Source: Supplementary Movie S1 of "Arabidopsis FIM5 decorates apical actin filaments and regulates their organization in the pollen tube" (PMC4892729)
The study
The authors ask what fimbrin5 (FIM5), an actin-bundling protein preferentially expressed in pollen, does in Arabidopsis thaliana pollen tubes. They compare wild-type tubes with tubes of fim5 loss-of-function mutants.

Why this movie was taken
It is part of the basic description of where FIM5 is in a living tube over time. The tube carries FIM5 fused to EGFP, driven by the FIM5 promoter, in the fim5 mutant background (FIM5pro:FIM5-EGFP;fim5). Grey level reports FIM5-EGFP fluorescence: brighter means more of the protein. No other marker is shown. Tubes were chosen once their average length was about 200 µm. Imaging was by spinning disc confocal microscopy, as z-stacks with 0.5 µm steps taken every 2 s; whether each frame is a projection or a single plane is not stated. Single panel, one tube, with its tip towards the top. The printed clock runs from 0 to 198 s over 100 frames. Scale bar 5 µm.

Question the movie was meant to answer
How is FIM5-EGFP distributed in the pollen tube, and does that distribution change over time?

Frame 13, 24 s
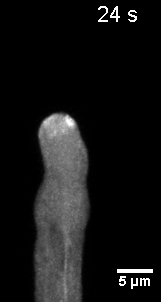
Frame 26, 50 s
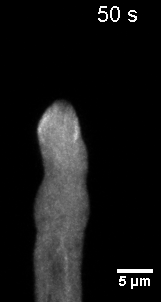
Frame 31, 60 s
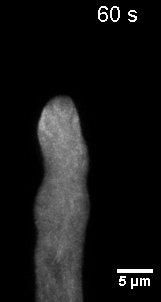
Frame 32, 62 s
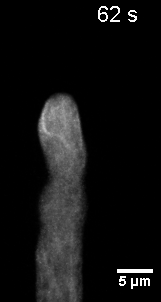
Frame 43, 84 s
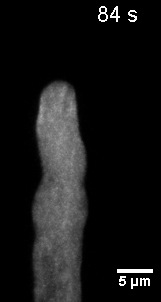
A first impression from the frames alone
FIM5-rich dome episodes go with widening and a change of growth axis better than with slowing alone. Seen: FIM5 fills the dome strongly in two episodes (about 16-40 s and 144-172 s). In both, the dome is wide or lopsided, a lasting shoulder or bulge stays in the wall, and a narrower dome then emerges on a shifted axis as the FIM5 signal falls (38-50 s; 174-198 s). Two other growth lulls (88-96 s and 124-136 s) have only weak or no dome FIM5 and leave no comparable bulge. In the second episode the dome signal begins rising during fast growth, before the slowdown. Inference: the apical FIM5 build-up may mark a loss of focus of the growth site (isotropic expansion, then re-selection of a tip) rather than a brake on elongation. FIM5 could also simply fill a dome that became wide for other reasons, and two episodes in one tube are few.

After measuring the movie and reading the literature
Bundling protein brightens slow, wide pollen tube tips
In one growing Arabidopsis pollen tube, the actin-bundling protein FIM5 brightened strongly at the tip in two of six slow spells; only one of the two came with clear widening and a change of direction, so whether FIM5 marks a loss of growth focus cannot be told.

The tests that would settle the interpretation cannot be run: there is one tube, no other movie, no free fluorescent protein and no marker of polarity or secretion. A second test, that both FIM5 episodes leave a bulge and a new axis, came out against the claim: 1 of 2 does.

A pollen tube lengthens at its dome, and its wall keeps a record of how wide the dome was. The first reader proposed that FIM5 fills the dome when the tip widens and changes axis, rather than simply when growth slows.

The two bright episodes are real. Dome FIM5 relative to the shank rises from 1.32 to 1.71 at 24-34 s and from 0.96 to 1.29 at about 160 s, while the shank does not brighten. Slowing is plainly not enough: of six speed minima, four gain little or no FIM5. Of the three of nearly equal depth, only that at 162 s has a wide dome and strong FIM5. Width 2 um behind the tip also tracks FIM5 better than speed under five detrendings, including after correction for bright edges. Extra thickness does not explain it: an old shank bulge, 29% wider than its neck, is only about 6% brighter.

But width is not enough either. After the second episode the tip stays at least 5.6 um wide in 13 frames, grows fast and is dim. At 126 s it widens with little FIM5. At 0-16 s it is fairly bright while fast. Without detrending, raw dome brightness follows speed better than 2-um width.

The first episode fits the story poorly. The tip nearly stops, widens by only 0.1-0.3 um, and lays down steadily narrowing wall with a one-sided shoulder; the axis merely straightens. The second leaves a 6.3 um bulge and a 0.75 um shift. FIM5 does not start before the slowdown: FIM5, slowing and width reach half-rise together at 150-152 s.

My reading, an inference, is that FIM5 reports dense apical actin when the tip is both slow and broad, all driven by the same growth oscillation. That FIM5 marks lost focus is untested.

The paper says apical FIM5 is maintained, and plots tip fluorescence with growth rate for what seems another tube, without width or angle (S1). The nearest paper opened ties ROP1, exocytosis and actin to tube width and guidance (PMC5698331); Qu 2017 could not be opened. What remains new is small: a description, in one tube, of FIM5 loading in slow, broad tips and not in equally slow narrower ones.

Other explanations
1. FIM5 build-up marks a defocused growth site (first reader), about 12%. For: episode 2 (bulge 6.3 um, then 0.75 um shift); 2-um width beats speed after detrending. Against: full pattern in 1 of 2 episodes; no lead; wide tip without FIM5 at 174-198 s. No polarity or secretion marker.
2. FIM5 follows slowing alone, about 13%. For: deepest stop has the brightest dome; raw dome grey follows speed better than width without detrending. Against: 4 of 6 speed minima (44, 60, 92, 126 s) gain 0-0.11.
3. Thicker dome, or changed cytosol/organelle exclusion, about 11%. For: no free fluorescent protein control. Against: static bulge effect about 6%; signal is partly filamentous and cortical.
4. Focus drift, bleaching or display, about 4%. For: frame 32 glitch; unknown projection. Against: shank does not rise with the dome; the bulge persists in the wall.

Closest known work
Nearest opened: PMC5698331 (passages read). Same: apical ROP1/actin/exocytosis machinery sets tube width and guidance; less exocytosis gives broader ROP1 and wider tubes; actin disruption gives transient ROP1 spreading and bulging tips. Differs: mutants and drugs, no fimbrin, no natural slow/wide spells.
PMC6556835 (passages): apical and subapical actin directly involved in growth and turning; fim5 tubes wider when short. No FIM5 time course with shape in the passages read.
PMC6092427 (opening part): slow and fast phases in lily; actin and secretion processes precede the speed maximum. No fimbrin.
PMC6258422 (passages): formin double mutants slightly wider and more curved; steady state.
PMC7744591, PMC6321563, PMC2684639, PMC4287052 (passages): reviews and Lifeact work; nothing on FIM5 and dome width found.
Not opened: Qu 2017 Mol Plant (apical actin in growth and turning, known here from citations), probably the nearest; PMC2198818 and PMC3634693 unavailable.
What is left as new: the descriptive point that, in this one tube, strong dome FIM5 came with slow and broad tips, and was absent from equally slow narrower ones.

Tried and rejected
- Fixed-threshold width (brightness would bias it): replaced by half-local-median at 0.3/0.5/0.7 and by edge-referenced thresholds; same pattern.
- Geometry as cause: static shank bulge effect too small.
- FIM5 leading slowing or widening: lags 0-2 s, half-rises equal. An apparent 8 s lead over midline-angle change was dropped, since the angle is measured 1.5-5 um behind the tip.
- Width as a sufficient condition: rejected by 13 wide, fast, dim frames at 174-198 s.
- Topmost-row tip position was too noisy; centre 1 um behind the tip used.
- p = 0.00 from circular shifts after detrending is not treated as significance: one autocorrelated record.
- Not possible here: other tubes, free fluorescent protein, ROP/exocytosis marker, WT or fim5 comparison.

